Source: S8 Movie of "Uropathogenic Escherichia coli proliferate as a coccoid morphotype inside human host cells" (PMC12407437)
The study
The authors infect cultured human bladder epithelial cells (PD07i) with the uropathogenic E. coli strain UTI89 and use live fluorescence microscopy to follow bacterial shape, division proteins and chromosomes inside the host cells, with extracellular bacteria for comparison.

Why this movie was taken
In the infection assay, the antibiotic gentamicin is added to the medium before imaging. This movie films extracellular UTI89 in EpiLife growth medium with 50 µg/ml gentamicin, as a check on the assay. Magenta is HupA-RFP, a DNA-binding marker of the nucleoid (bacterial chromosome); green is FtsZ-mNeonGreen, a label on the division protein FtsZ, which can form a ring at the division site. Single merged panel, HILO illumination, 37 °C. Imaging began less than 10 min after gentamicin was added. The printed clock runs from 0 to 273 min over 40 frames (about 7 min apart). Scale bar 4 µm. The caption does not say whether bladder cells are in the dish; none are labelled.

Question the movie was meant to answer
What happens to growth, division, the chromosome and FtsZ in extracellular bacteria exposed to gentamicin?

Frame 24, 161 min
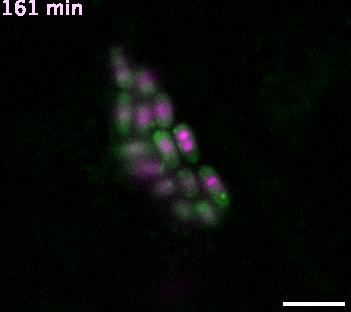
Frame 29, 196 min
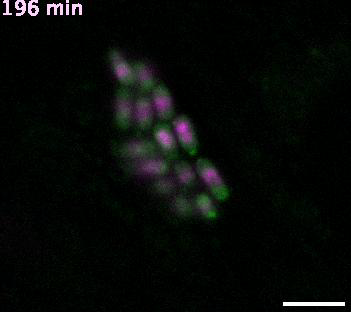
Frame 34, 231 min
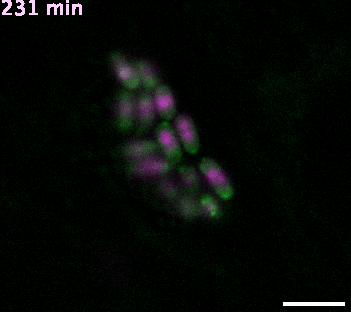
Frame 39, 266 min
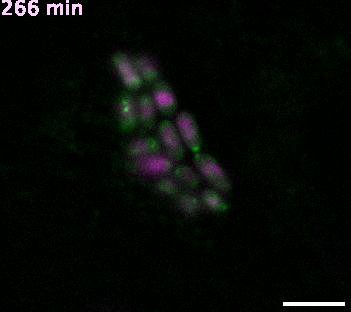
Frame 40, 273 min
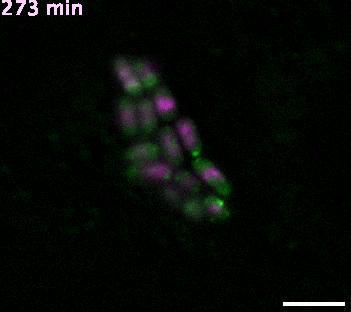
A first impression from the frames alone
Neighbouring chromosomes split into extended and compact states under the same drug exposure. The neighbour's nucleoid lengthens from 161 min and the central cell's from about 210 min, with the lower-right cell's doing so intermittently. The rightmost row cell keeps a short, bright nucleoid with DNA-free ends to 273 min, at times as wide as it is long. The initial compaction fits translation arrest; late extension without growth needs another step. Loss of polysomes or free ribosomal subunits entering the DNA, lost transcription, altered HU binding or DNA damage are possible. The cells may differ in drug load or energy state. The compact cell may partly be tilted.

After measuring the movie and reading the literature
One drug-stopped bacterium's chromosome re-lengthens, its neighbour's stays short
Under the same antibiotic, one of 14 tracked bacteria showed a clear and lasting re-lengthening of its shrunken chromosome without measurable cell growth while a close neighbour's stayed short, but the two look about equally voluminous, so the difference may be only one of shape or viewing angle.

Untested and adverse points first. The movie has no 3D view, independent DNA stain, ribosome label, drug-uptake or viability marker, so cause and true volume cannot be tested. Of 14 tracked bacteria, only one shows a clear, lasting lengthening of its chromosome signal; six are flat or shorter, and even the best case gives p=0.09 when the time series is respected.

Gentamicin stops extracellular UTI89 from dividing and their chromosomes draw in to mid-cell, as the paper's caption says. The first reader saw neighbours later split into extended and compact chromosomes. 

The right-hand neighbour supports part of this. Its HupA signal went from 0.89 um (126-154 min) to 1.31 um (210-273 min) at constant width, in two separate trackings, and at thresholds of 35, 50 and 65% of peak. Its cell did not measurably grow, although cell length is noisy. Saturation affects earlier frames and would hide the effect; simulated bleaching, background and blur do not reproduce it. A cruder frame-averaged census barely shows the change. The lower-right cell lengthened too, but jumps between frames; the central cell gained only 0.14 um. The rightmost row cell stayed at 0.90 um.

The reading as two states of compaction does not hold. The short chromosome is wider, and a coarse volume estimate is 0.48-0.52 for all four cells late on. Shapes across the field are continuous. The contrast is long and thin against short and round, and part of it may be how each nucleoid lies relative to the microscope.

If the one clear lengthening is a real movement of DNA, a known process could fit. After rifampicin, nucleoids first contract, then lengthen while staying narrow, attributed to polysomes dissolving into subunits that mix with DNA; under chloramphenicol they stay condensed. Aminoglycosides do split ribosomes. This is inference: nothing in the movie shows ribosome loss.

The source text passages, Fig 4, S6, S9 and S10 Figs do not report the late change. The nearest opened paper is PMC4488752. What remains new is narrow: one gentamicin-arrested cell re-lengthening after two hours beside one that did not. No second movie can test it. The decisive experiment is 3D imaging of a DNA dye and labelled ribosomes in the same cells, with many cells counted.

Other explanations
1. Late physiological re-extension after translation arrest, through ribosome dissociation and subunits mixing with DNA (about 25%, as the cause of N's lengthening). For: aminoglycosides split 70S ribosomes in E. coli; free subunits are the published explanation for narrow, axial late expansion after rifampicin. Against: only 1 clear cell of 14, 6 of 14 flat or shorter; N's volume proxy rose only from 0.39 to 0.48 (p=0.055, frames not independent).

2. Orientation and focus: tilt, rolling or a lobe moving in and out of the HILO sheet (about 20% for N; likely for much of LR's and C's jumps). For: length and peak brightness anticorrelate (rho -0.6 to -0.8); N often has two peaks along its axis, Row3 almost always one; cell lengths noisy. Against: simulated blur up to 2.5 px barely lengthens N and widens it; N's late cell length does not rise, as untilting would require.

3. Bleaching, background or saturation alone (about 5%). For: half signal plus background 20 raises N from 1.11 to 1.22 um at half maximum. Against: it would raise Row3 to 1.39, but Row3 falls; background-subtracted lengths do not change; clipping works the other way.

4. HupA leaving DNA, DNA damage, lost transcription, or late segregation giving two lobes (about 5%): untested. S9 compares HupA with DNA dye only without this treatment.

5. Different drug load or energy state as the reason cells differ: untested, no evidence either way.

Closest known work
Nearest: PMC4488752 (opened, passages). Rifampicin and chloramphenicol contract E. coli nucleoids within minutes; after rifampicin they re-expand axially by 10-30 min, longer but narrower, explained by polysomes turning into subunits. Same: contraction, then narrow axial extension. Left as new: gentamicin, hours, and one tracked cell doing so beside one that did not.

PMC12009437 (opened, passages): same rifampicin/chloramphenicol contrast in fixed population averages; no gentamicin in the passages read.

PMC7406350 (opened, passages): aminoglycosides dissociate ribosomes; a keyword search for nucleoid and chromosome returned no nucleoid measurement.

PMC2586660 (opened, passages): nucleoids decondensed in starved wild type, condensed in relA mutants or with chloramphenicol; other arrest, fixed cells.

PMC2749335 (abstract opening only): gentamicin and Min oscillation.

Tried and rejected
- 'Two states' rejected: continuous aspect ratios, similar volume proxies, 14-cell spread of changes.
- Group claim for three cells narrowed to one clear cell after the 14-cell count and circular-shift test.
- Cell length by half-maximum of green failed; valley-stopped profiles are approximate and had noisy axes; green-only repeat was noisier.
- First tracks of other cells merged or jumped; retracked by patch matching.
- Saturation, bleaching plus background and defocus rejected as sole causes of N's trend.
- No common focus jump: detrended correlations -0.37 to 0.25.
- S7 sizes not used as baseline: dividing, bleached, fragmented by threshold.
- Seven of ten-odd searches on nucleoids under aminoglycosides or bactericidal drugs found no late gentamicin expansion; title and abstract search of open papers only.

